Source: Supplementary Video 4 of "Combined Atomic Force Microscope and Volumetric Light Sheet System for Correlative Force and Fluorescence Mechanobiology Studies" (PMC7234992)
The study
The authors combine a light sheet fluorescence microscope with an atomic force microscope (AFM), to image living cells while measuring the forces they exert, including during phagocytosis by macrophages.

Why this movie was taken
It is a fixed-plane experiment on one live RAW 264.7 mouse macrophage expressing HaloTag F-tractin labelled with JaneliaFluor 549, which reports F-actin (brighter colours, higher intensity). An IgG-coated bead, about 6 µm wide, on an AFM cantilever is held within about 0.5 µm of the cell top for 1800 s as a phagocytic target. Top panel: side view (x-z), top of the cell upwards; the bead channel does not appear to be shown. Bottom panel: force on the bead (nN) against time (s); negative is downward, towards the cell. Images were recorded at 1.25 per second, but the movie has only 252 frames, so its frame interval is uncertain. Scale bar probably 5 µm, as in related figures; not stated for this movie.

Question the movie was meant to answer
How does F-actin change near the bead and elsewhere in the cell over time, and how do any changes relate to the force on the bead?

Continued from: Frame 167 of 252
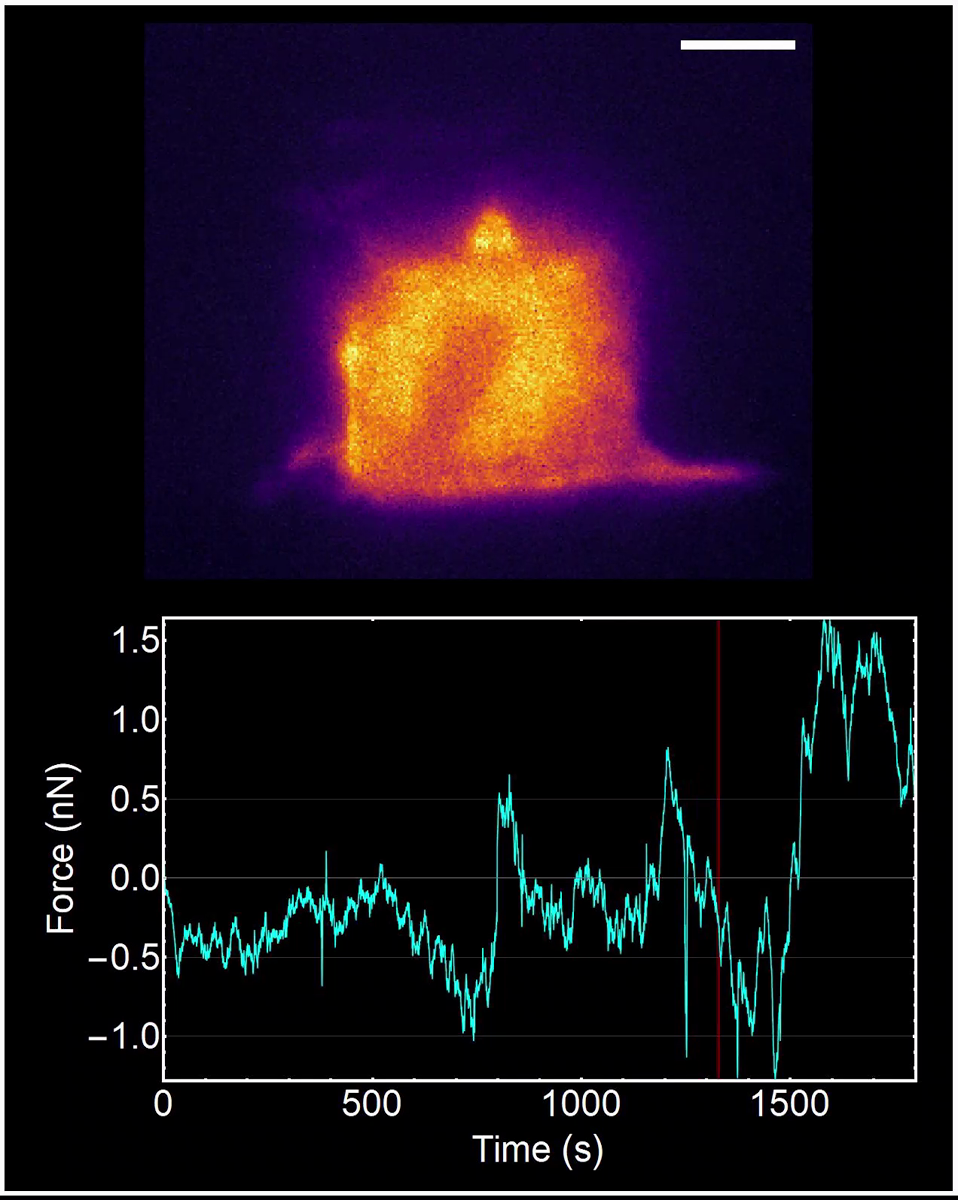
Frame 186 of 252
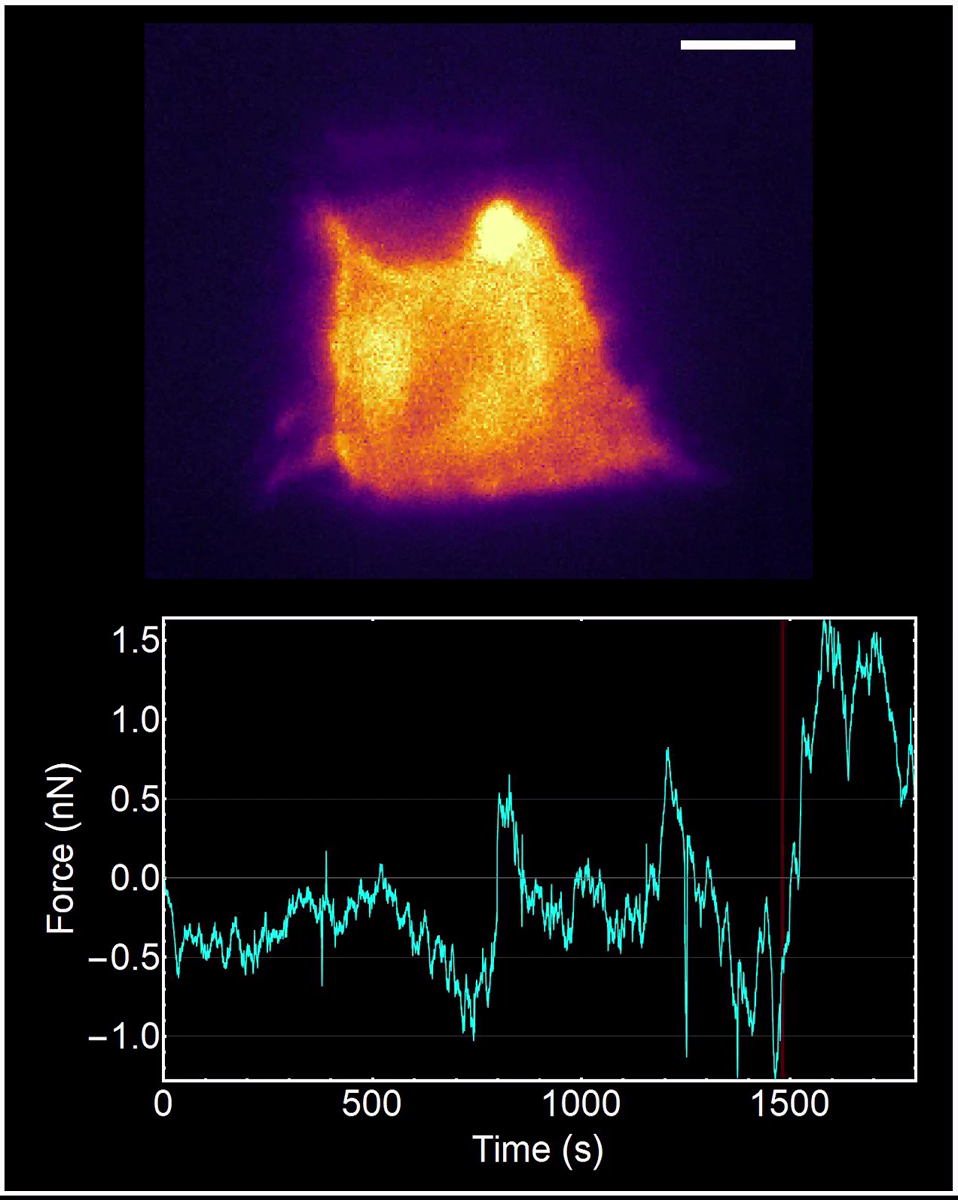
The macrophage rebuilds a two-sided, cup-like apex and makes its strongest sustained pulls so far. A faint, oblique process stands at the flank-side corner by about 1336 s, fills with dense F-actin near 1435 s, then dims and thickens into a raised corner. The apical mass brightens and briefly spreads down the shoulder near 1460 s, then rounds up, still in the place it has held for several minutes. The gap between the two is about 6 µm if the bar is 5 µm, close to bead width. Both could be arms of one cup, though the floor gains no dense band. Local Arp2/3 assembly probably builds both sides.

Meanwhile the shoulder draws into a slope, and the basal extension lengthens at first, then shortens into a broader foot, perhaps through actomyosin tension.

Pull reaches about −0.9 nN near 1370 s, with a seconds-long spike beyond −1.25 nN, and about −1.0 nN near 1410 s, both before the flank-side arm brightens. It eases to −0.15 nN soon after the arm does. It then deepens to at least −1.25 nN near 1465 s, within one frame of the mass's brightest moment, but halves by 1483 s while the mass stays very bright. A cup can pull, but F-actin amount does not set force.

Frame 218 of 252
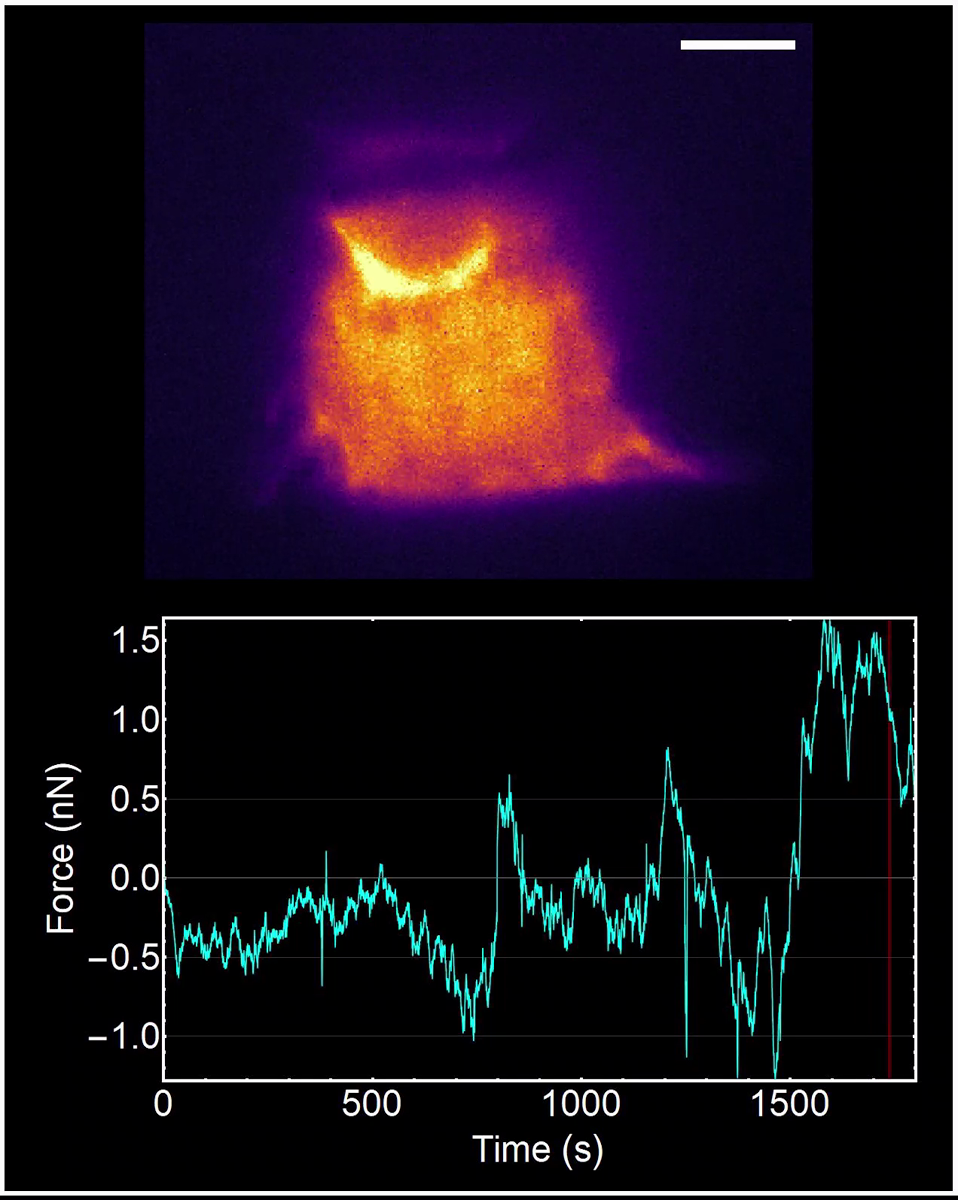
The macrophage joins the two raised arms with a dense F-actin floor, forming the clearest cup-like structure so far, as its pull becomes a strong push. The floor first brightens near the flank-side arm around 1520 s, becomes continuous by 1570 s and thickens until about 1650 s. By 1740 s it has thinned to a rounded crescent about 7 µm across, if the bar is 5 µm, a good match to the unseen bead. Fcγ-receptor signalling probably drives this Arp2/3 assembly; thinning implies that disassembly then exceeds assembly, though movement through the plane could contribute.

Pull was already easing before the floor brightened, but force then jumps to +1.0 nN near 1530 s and at least +1.6 nN near 1580 s. Polymerisation beneath the bead could therefore help push it upward, unlike the earlier pushes without an apical burst. The match is loose: force dips to +0.6 nN near 1640 s while the floor is thick, recovers to +1.5 nN, then falls to about +1.0 nN as it thins. The nuclear shadow also fades, so cell-body movement may contribute.

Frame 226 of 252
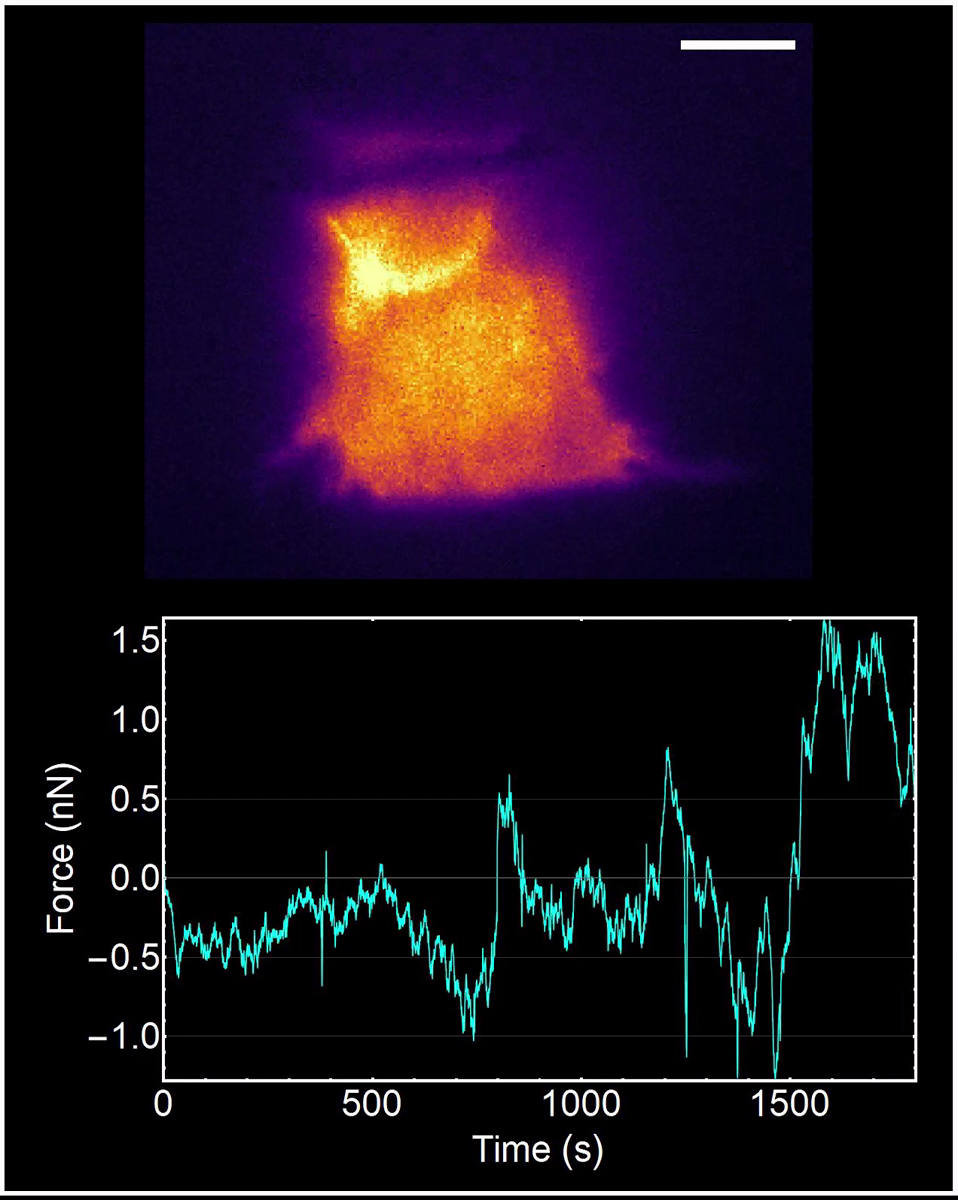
The macrophage keeps its cup-like crescent but shifts the F-actin toward the flank-side arm, while its push on the bead falls and then partly recovers. Both arms stay raised, but the shoulder-side half thins as the flank-side base thickens and, by about 1795 s, spreads down the upper flank. Probably Arp2/3 assembly continues there while disassembly dominates opposite. Diffuse signal within the concavity also increases, perhaps from cup walls just outside this plane. The arms do not close over the top, so engulfment is not shown.

The shoulder side straightens into a slope, then its basal extension retracts by about 2–3 µm if the bar is 5 µm, leaving a thin fibre and a brief F-actin patch. Actomyosin contraction with adhesion release would fit.

Force falls from +1.0 to about +0.45 nN near 1770 s while the crescent persists, then rebounds, briefly exceeding +1.0 nN near 1790 s. The rebound accompanies both flank-side assembly and basal retraction, so this plane cannot separate polymerisation from cell-body contraction as its cause.

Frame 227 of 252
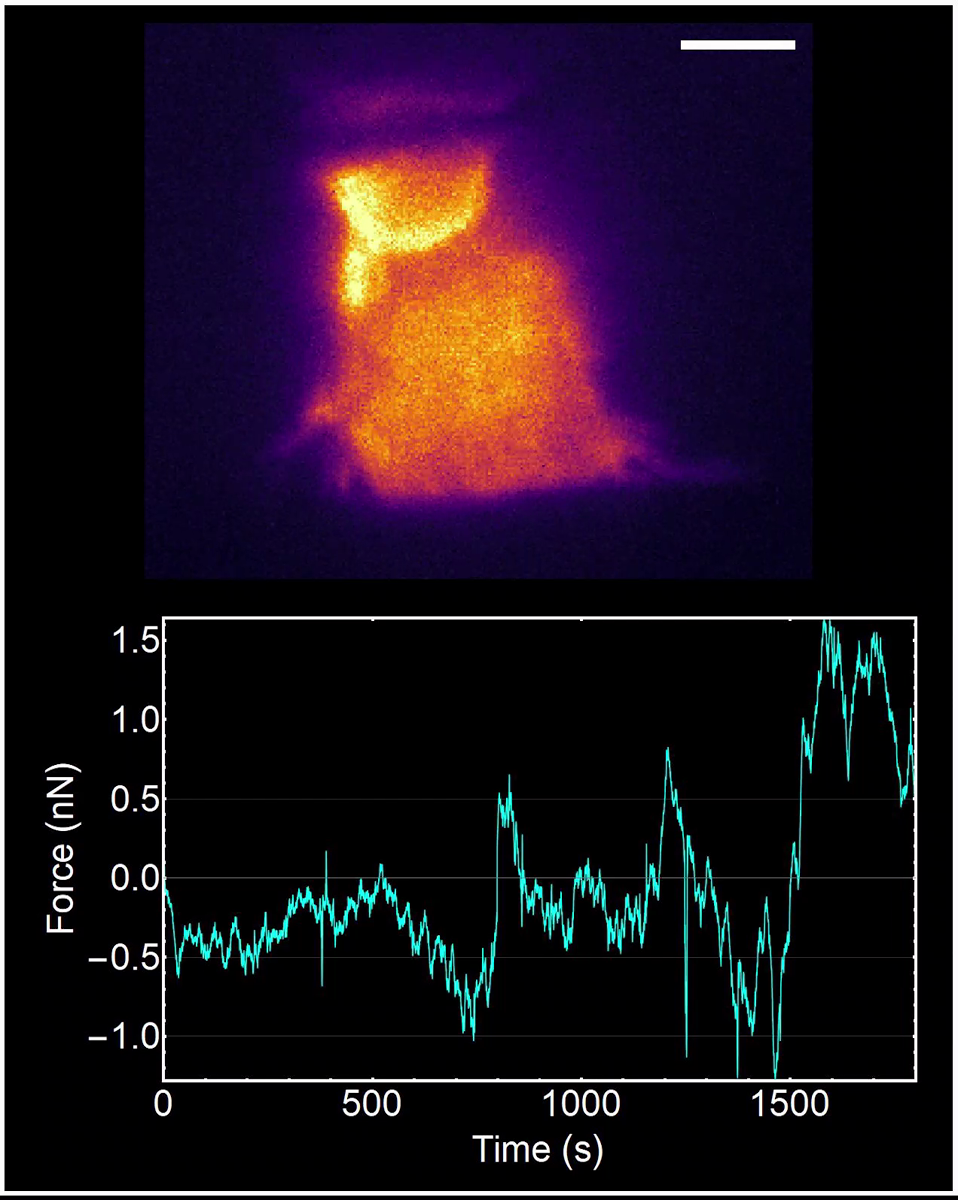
The macrophage is probably being stretched from above and keeps its grip on the bead. The whole crescent, with both arms and its floor, rises by about 1.9 µm (if the bar is 5 µm) while the base and its thin attached processes stay put. A faint signal above the cup, probably light scattered or reflected at the bead or cantilever, rises by nearly the same amount. Such matched movement in one frame fits lifting of the cantilever at the end of the 1800 s hold better than cup growth. In the paper's companion fixed-plane movie, where the bead is visible as a dark sphere, bead and cup also rise together just after the force trace ends. The trace has ended here too, so this load cannot be read, and the frame interval, 8 s until now, may differ.

The cup's survival strengthens the case for real bead contact, which I had only inferred, presumably through Fcγ receptors bound to IgG. The upper body rises and narrows beneath it, and dense F-actin now runs about 3 µm down the upper flank. This may be a tensed cortical band linking cup to body, reinforced by new assembly. The arms remain open, so engulfment is still not shown.

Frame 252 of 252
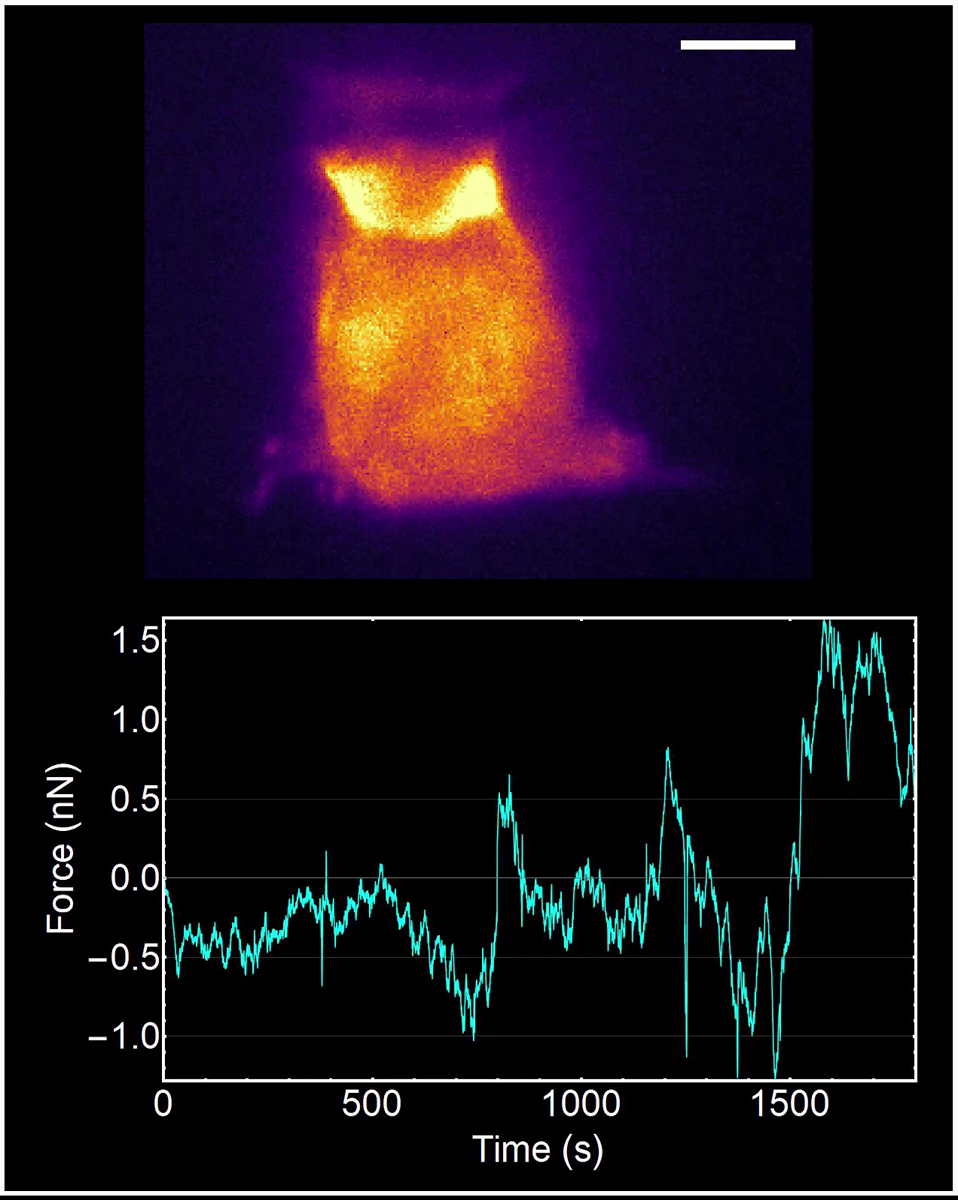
The macrophage keeps its cup and rebuilds it, with F-actin now concentrated in the arms. The crescent first thins and dims, then both arms brighten strongly and thicken into wedges about 7 µm apart (if the bar is 5 µm) while the floor stays thinner. In Fcγ-receptor phagocytosis of large beads, actin disassembles at the cup base as pseudopods advance along the target (PMC4634337), and this pattern fits. Yet the arms do not close over the top, and the small further rise of the cup, about 0.4 µm, is shared by the faint signal above it. The arms therefore gain no clear ground on the bead and engulfment is still not shown, perhaps because the cantilever restrains it.

The upper-flank band fades over the next ten or so frames while the cup stays raised. A dense band is therefore not needed to hold the cup later, but it could still have carried tension early on: in the companion movie, an F-actin strand between cup and body also lengthens as the bead lifts and later fades. The body then fills the narrow region beneath the cup and the flank bulges, as the basal extension shortens after a brief lengthening. Cytoplasm is probably shifting upward. With no force readout here, this second assembly cannot be tied to pushing or pulling.

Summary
The macrophage keeps rebuilding its F-actin cortex, probably through Arp2/3 assembly and rapid disassembly, while actomyosin tension and adhesion reshape its body. Until about 640 s, F-actin patches at the flank, shoulder and apex mostly last tens of seconds, as in ruffling, and force stays mostly between 0 and −0.6 nN. Pull deepens to −1.0 nN near 745 s, with a transient cup-like band around 720 s, then switches near 800 s to a push of +0.65 nN as the cell top sinks. From about 865 s, F-actin accumulates at the shoulder-side corner, which then keeps its place while the body moves; a second push reaches +0.8 nN near 1207 s, again as the top sinks. A flank-side arm forms around 1336–1435 s, and sustained pull reaches at least −1.25 nN near 1465 s. The arms join through a dense F-actin floor by 1570 s as push reaches at least +1.6 nN. After the force trace ends, the cup rises abruptly by about 1.9 µm, probably as the cantilever lifts, and its arms brighten strongly. Engulfment is never shown.

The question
Partly. Near the inferred bead, F-actin progresses from transient patches to a long-lived corner mass, two arms and a continuous crescent (frames 91, 126, 186, 218), then strong arms with a thinner floor (252). The corner mass barely shifts from about 930 s until it becomes the shoulder-side arm, while the flank moves by 1–2 µm, which supports anchoring at the bead. Elsewhere, flank and basal assemblies come and go, usually without matching force changes. The clearest association is floor assembly with the strongest push (frames 186–218), but the force reversal begins before the floor brightens, and force dips while it is thick. The strongest pulls occur with raised arms but no dense floor. Earlier pushes (frames 101, 157) lack an apical burst and coincide with a lowering of the apex by about 0.5–1 µm, so they are not protrusion in this plane. F-actin brightness alone does not predict force. One plane, an unseen bead and one cell prevent causal conclusions.

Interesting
First, the cell pushes outward most strongly while F-actin fills the cup floor. Polymerisation there may lift the bead before inward pulling. Confidence is low: in the paper's companion fixed-plane movie, dense F-actin directly beneath a visible bead accompanies sustained pulling instead. Arms squeezing the bead below its widest part could also drive it upward, since target constriction is a known feature of Fc-receptor phagocytosis (PMC8585483), and cell-body movement may contribute. Acute Arp2/3 inhibition (CK-666) or myosin II inhibition (blebbistatin), with volumetric imaging and force recording, could separate these.

Second, the flank and nuclear shadow shift back and forth over minutes, with little consistent effect on force, whereas both early pushes begin as the apex sinks. The body may oscillate through actomyosin contraction largely uncoupled from the bead, and the early pushes may reflect movement of cell or bead relative to each other. The movement is clear, but its cause is uncertain. Tracking a labelled bead in z, with labelled myosin II and a nuclear marker, could test this.

Third, the arms brighten after the apparent lift while the floor stays thinner. Stretch may trigger reinforcement, as may the F-actin strand that lengthens when the bead lifts in the companion movie, or the cup may be maturing normally; confidence is low. Controlled retractions of IgG-coated and control beads, compared with unlifted cups and with force recorded, would separate these. A bead label and membrane marker would confirm contact.

